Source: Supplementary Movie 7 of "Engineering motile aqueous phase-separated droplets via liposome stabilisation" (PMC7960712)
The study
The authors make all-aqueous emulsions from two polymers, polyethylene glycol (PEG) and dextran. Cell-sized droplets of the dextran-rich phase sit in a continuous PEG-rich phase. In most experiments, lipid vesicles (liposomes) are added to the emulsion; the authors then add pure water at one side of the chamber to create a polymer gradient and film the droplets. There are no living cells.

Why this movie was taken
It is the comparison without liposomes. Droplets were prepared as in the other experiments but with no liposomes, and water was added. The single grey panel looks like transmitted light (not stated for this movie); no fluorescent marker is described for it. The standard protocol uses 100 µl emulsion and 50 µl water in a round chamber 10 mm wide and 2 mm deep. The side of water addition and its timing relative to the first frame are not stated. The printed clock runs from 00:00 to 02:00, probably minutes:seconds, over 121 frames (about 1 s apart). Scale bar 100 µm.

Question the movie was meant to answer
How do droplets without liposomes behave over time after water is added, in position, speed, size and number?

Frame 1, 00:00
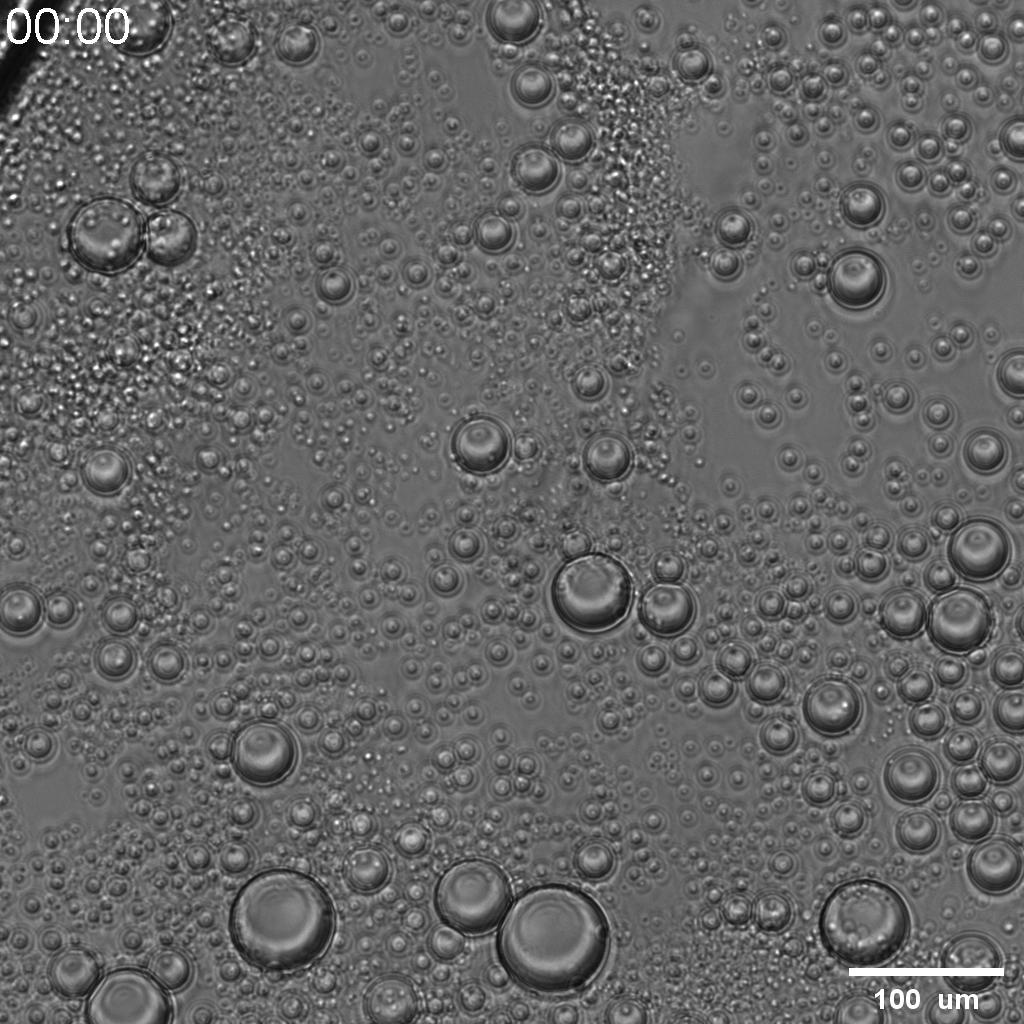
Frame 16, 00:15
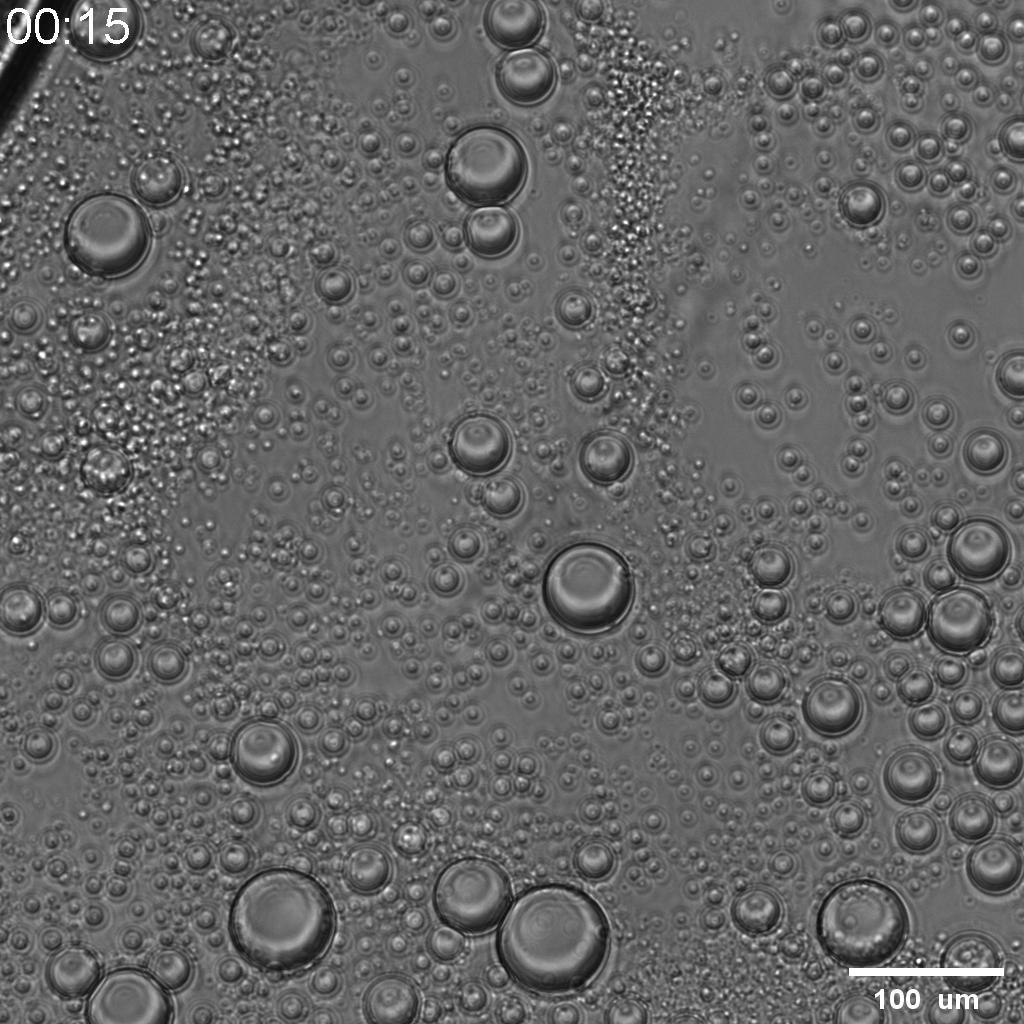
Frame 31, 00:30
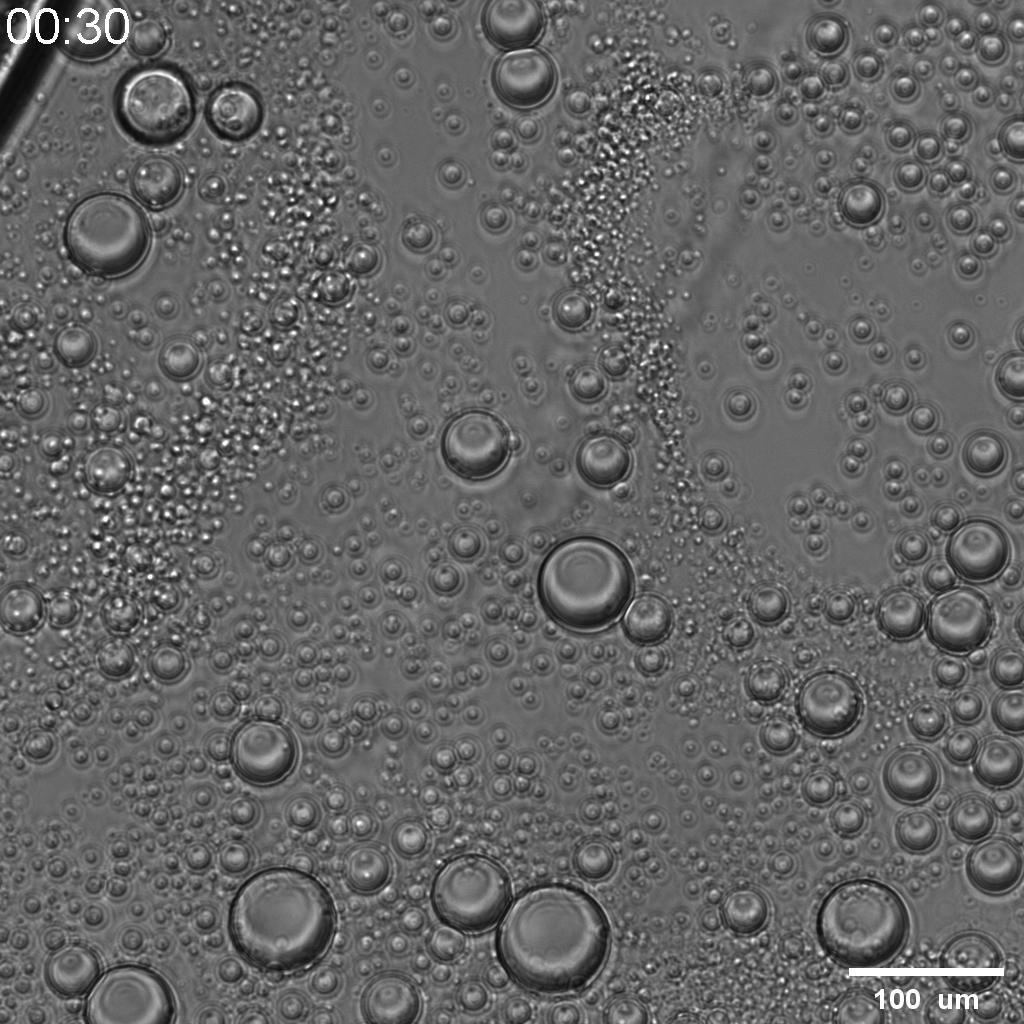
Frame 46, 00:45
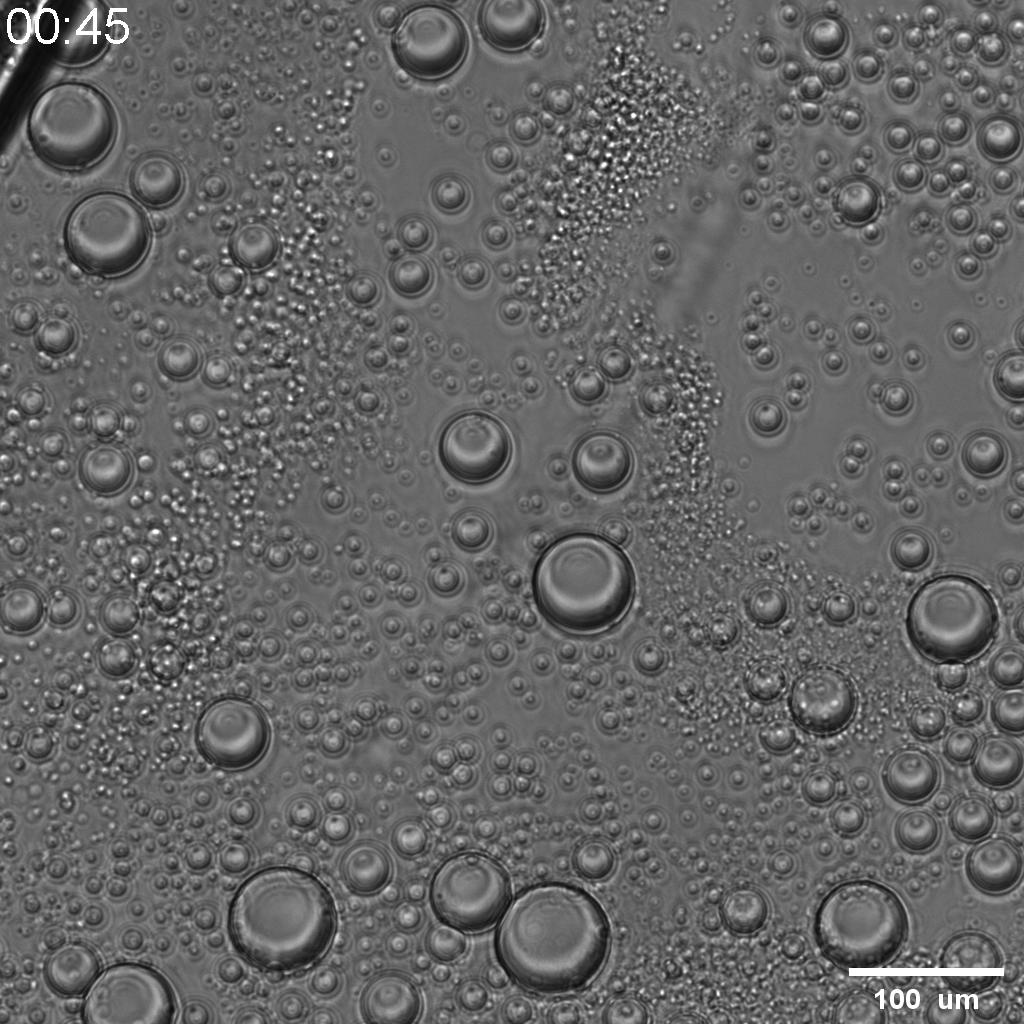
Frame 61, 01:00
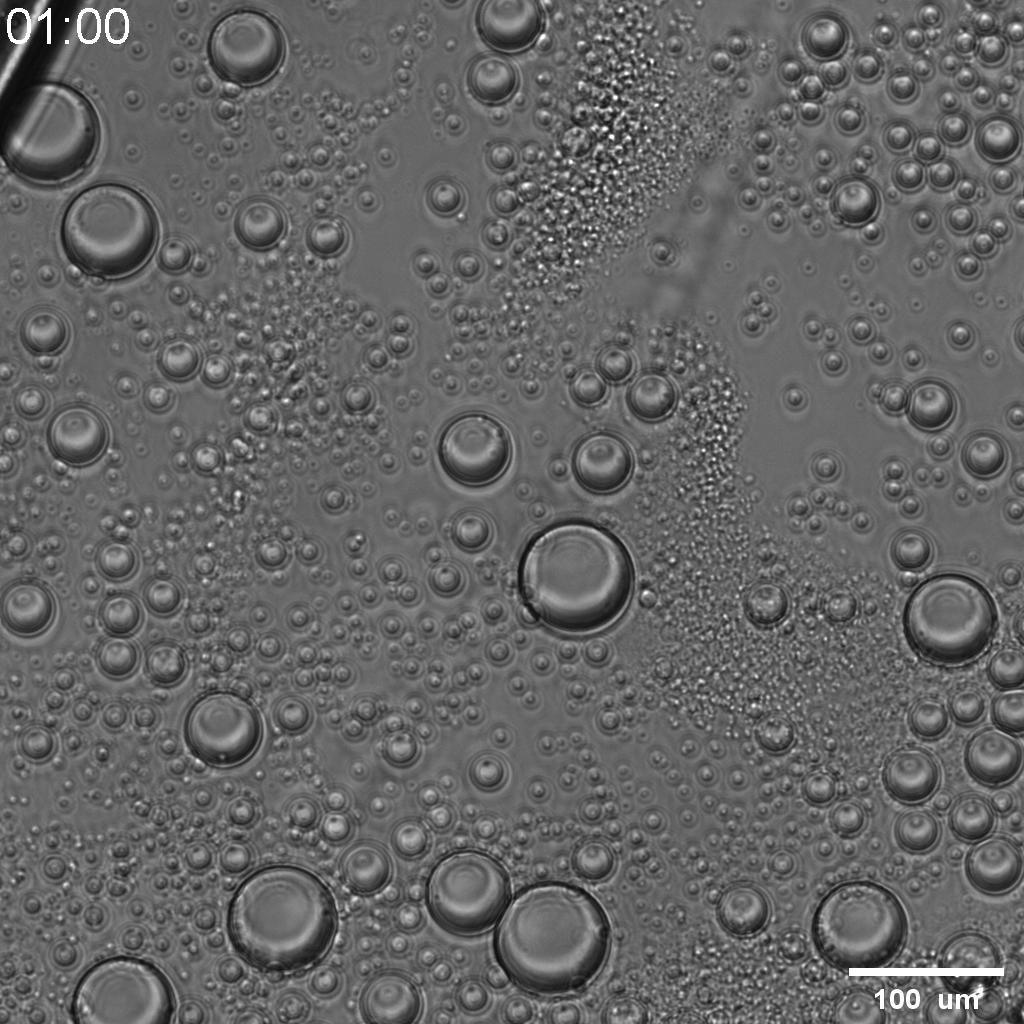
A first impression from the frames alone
An out-of-focus streak turns into a row of blobs and then disappears. Seen: a thin diagonal line is present at 00:00, looks broader with two edges by about 00:37-00:45, resolves into a row of blurred blobs by about 01:00-01:12, and is almost gone by 01:28. The notes do not mention it. It changes, so it is unlikely to be a fixed scratch. Established: a liquid thread can bead up under interfacial tension, slowly when tension is very low. Inference: it could be a polymer-rich thread at another height breaking into droplets, a row of droplets coarsening, or a refractive-index streak from incompletely mixed water. The fine-droplet band runs roughly parallel to it, so both may mark the same shear or mixing boundary.

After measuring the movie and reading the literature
Blurred line is a drifting, beaded row
In one film of polymer droplets, a blurred diagonal line is a beaded row drifting along its own length at about 2 micrometres per second and then sideways, and most of its gaps were already there when the material could first be measured.

The decisive tests, a z-stack and labelled dextran, cannot be run on this film, and no second liposome-free movie exists. What follows concerns one streak in one movie.

The first reader saw a blurred diagonal streak turn into a row of blobs and vanish, and offered thread breakup, a row of droplets or a mixing streak. The streak is real: a soft bright line with dark flanks, clearest at about frames 33-61. It does not broaden; its core stays 12-15 um wide from frame 1 to 85.

What the still frames hid is that the pattern travels. Along the line the blobs move toward the lower left at 2.0-2.1 um/s, while in-focus droplets beside them stand still. The correlation is 0.80, against at most 0.20 for shuffled frames. A fixed patch of the image therefore shows different material at different times, so the apparent change from line to beads there is not by itself evidence of breakup. The end is also partly displacement: the line slides left from x=716 to 656 between frames 53 and 89 while fading.

I then followed the material. Of 10 gap tracks, 6 were present when first measurable; 4 were first detected within the window, 3 of them briefly. Of 7 tracks with enough points, 3 deepened and 4 did not. Modulation relative to streak contrast shows no steady rise, though it increases between frames 49 and 66. This result is mixed. Breakup during the film is not shown but not excluded, and before about frame 20 overlying droplets and low contrast hide much of the line. A caution also counts against my own reading: gaps followed at zero speed lasted long in 7 of 19 tracks, so gap lifetime is weak evidence and the motion rests on the correlations.

The best explanation, at about 70%, is an out-of-focus row of droplets, or an already beaded thread, being carried past. Its height, its composition, what aligned it and what moves it are inference. Fine droplets beside it often move in a similar direction, which suggests a shared current, but weakly.

The five other movies opened show only liposome fluorescence and cannot test this. All five main figures, Supplementary Fig. 8 and the searched SI text do not describe the streak; this experiment appears there only as velocities of selected droplets. The SI leaves room for some convection. A flow-borne filament is known in another PEG/dextran system with a different drive. Drifting aligned droplets would be ordinary, so interest is low.

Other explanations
1. Thread breaking up during the movie (about 20%). For: 3 of 7 gaps deepen and 4 of 10 are first seen inside the window; one gap went 8.0 to 17.9 over frames 37-61. Against: 4 of 7 do not deepen, that same gap then eased to 12.6 and 7.6, 3 of the 4 new gaps were brief, width flat. Blur hides the true radius, so spacing/width (about 2) cannot test Rayleigh-Plateau.
2. Refractive-index streak from unmixed water (about 7%). For: soft contrast beside a clear region. Against: discrete gaps, 6 of 10 followed for at least 18 frames, though that lifetime test is weak.
3. Focus change (about 2% as sole cause; may alter contrast). Against: static in-focus droplets keep r 0.90-0.97 through frame 87; focus cannot give axial motion.
4. Scratch, fibre on the glass or decoding artefact (under 1%). Against: motion past still droplets, r 0.80 versus null maximum 0.20.

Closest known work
Nearest opened: PMC9684484 (passages). Same: PEG/dextran, a filament from a dextran-rich droplet carried by convection. Different: salt/surfactant Marangoni drive at the air surface, one source droplet, rising and coiling filament. Left as new: only this beaded out-of-focus row in a diluted liposome-free emulsion, seen once and unidentified.
PMC7960712, opened: same movie; reports large-droplet speeds, not the streak.
PMC4490368, not opened (abstract only): Plateau-Rayleigh undulations on a fibre. Same: beading in principle. Different: solid fibre; growth measured there, not established here.
PMC6820865, not opened (abstract only): PEG/dextran droplets by flow focusing; device-made.
Seven searches (21, 22, 26-28, 33, 34) returned no identical report.

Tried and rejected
Gap lifetime as the main proof of motion: rejected, because the zero-speed control also gives long tracks (7 of 19 against 6 of 10). Spatial-spectrum spacing (23-37 um) was noisy and contaminated early by overlying droplets; gap positions in a check give roughly 40-50 px (26-32 um). Corner-bar slope fits were inconsistent (0.07, -0.25, 0.14, -0.09, 0.27), so no link between bar and streak is claimed. The cross-movie low-pass statistic in a check was not specific to streaks. Ridge fits after about frame 93 jump to other features. Fine-droplet velocimetry is weak in many windows. A check was truncated after frame 59; a check replaces it for counts.

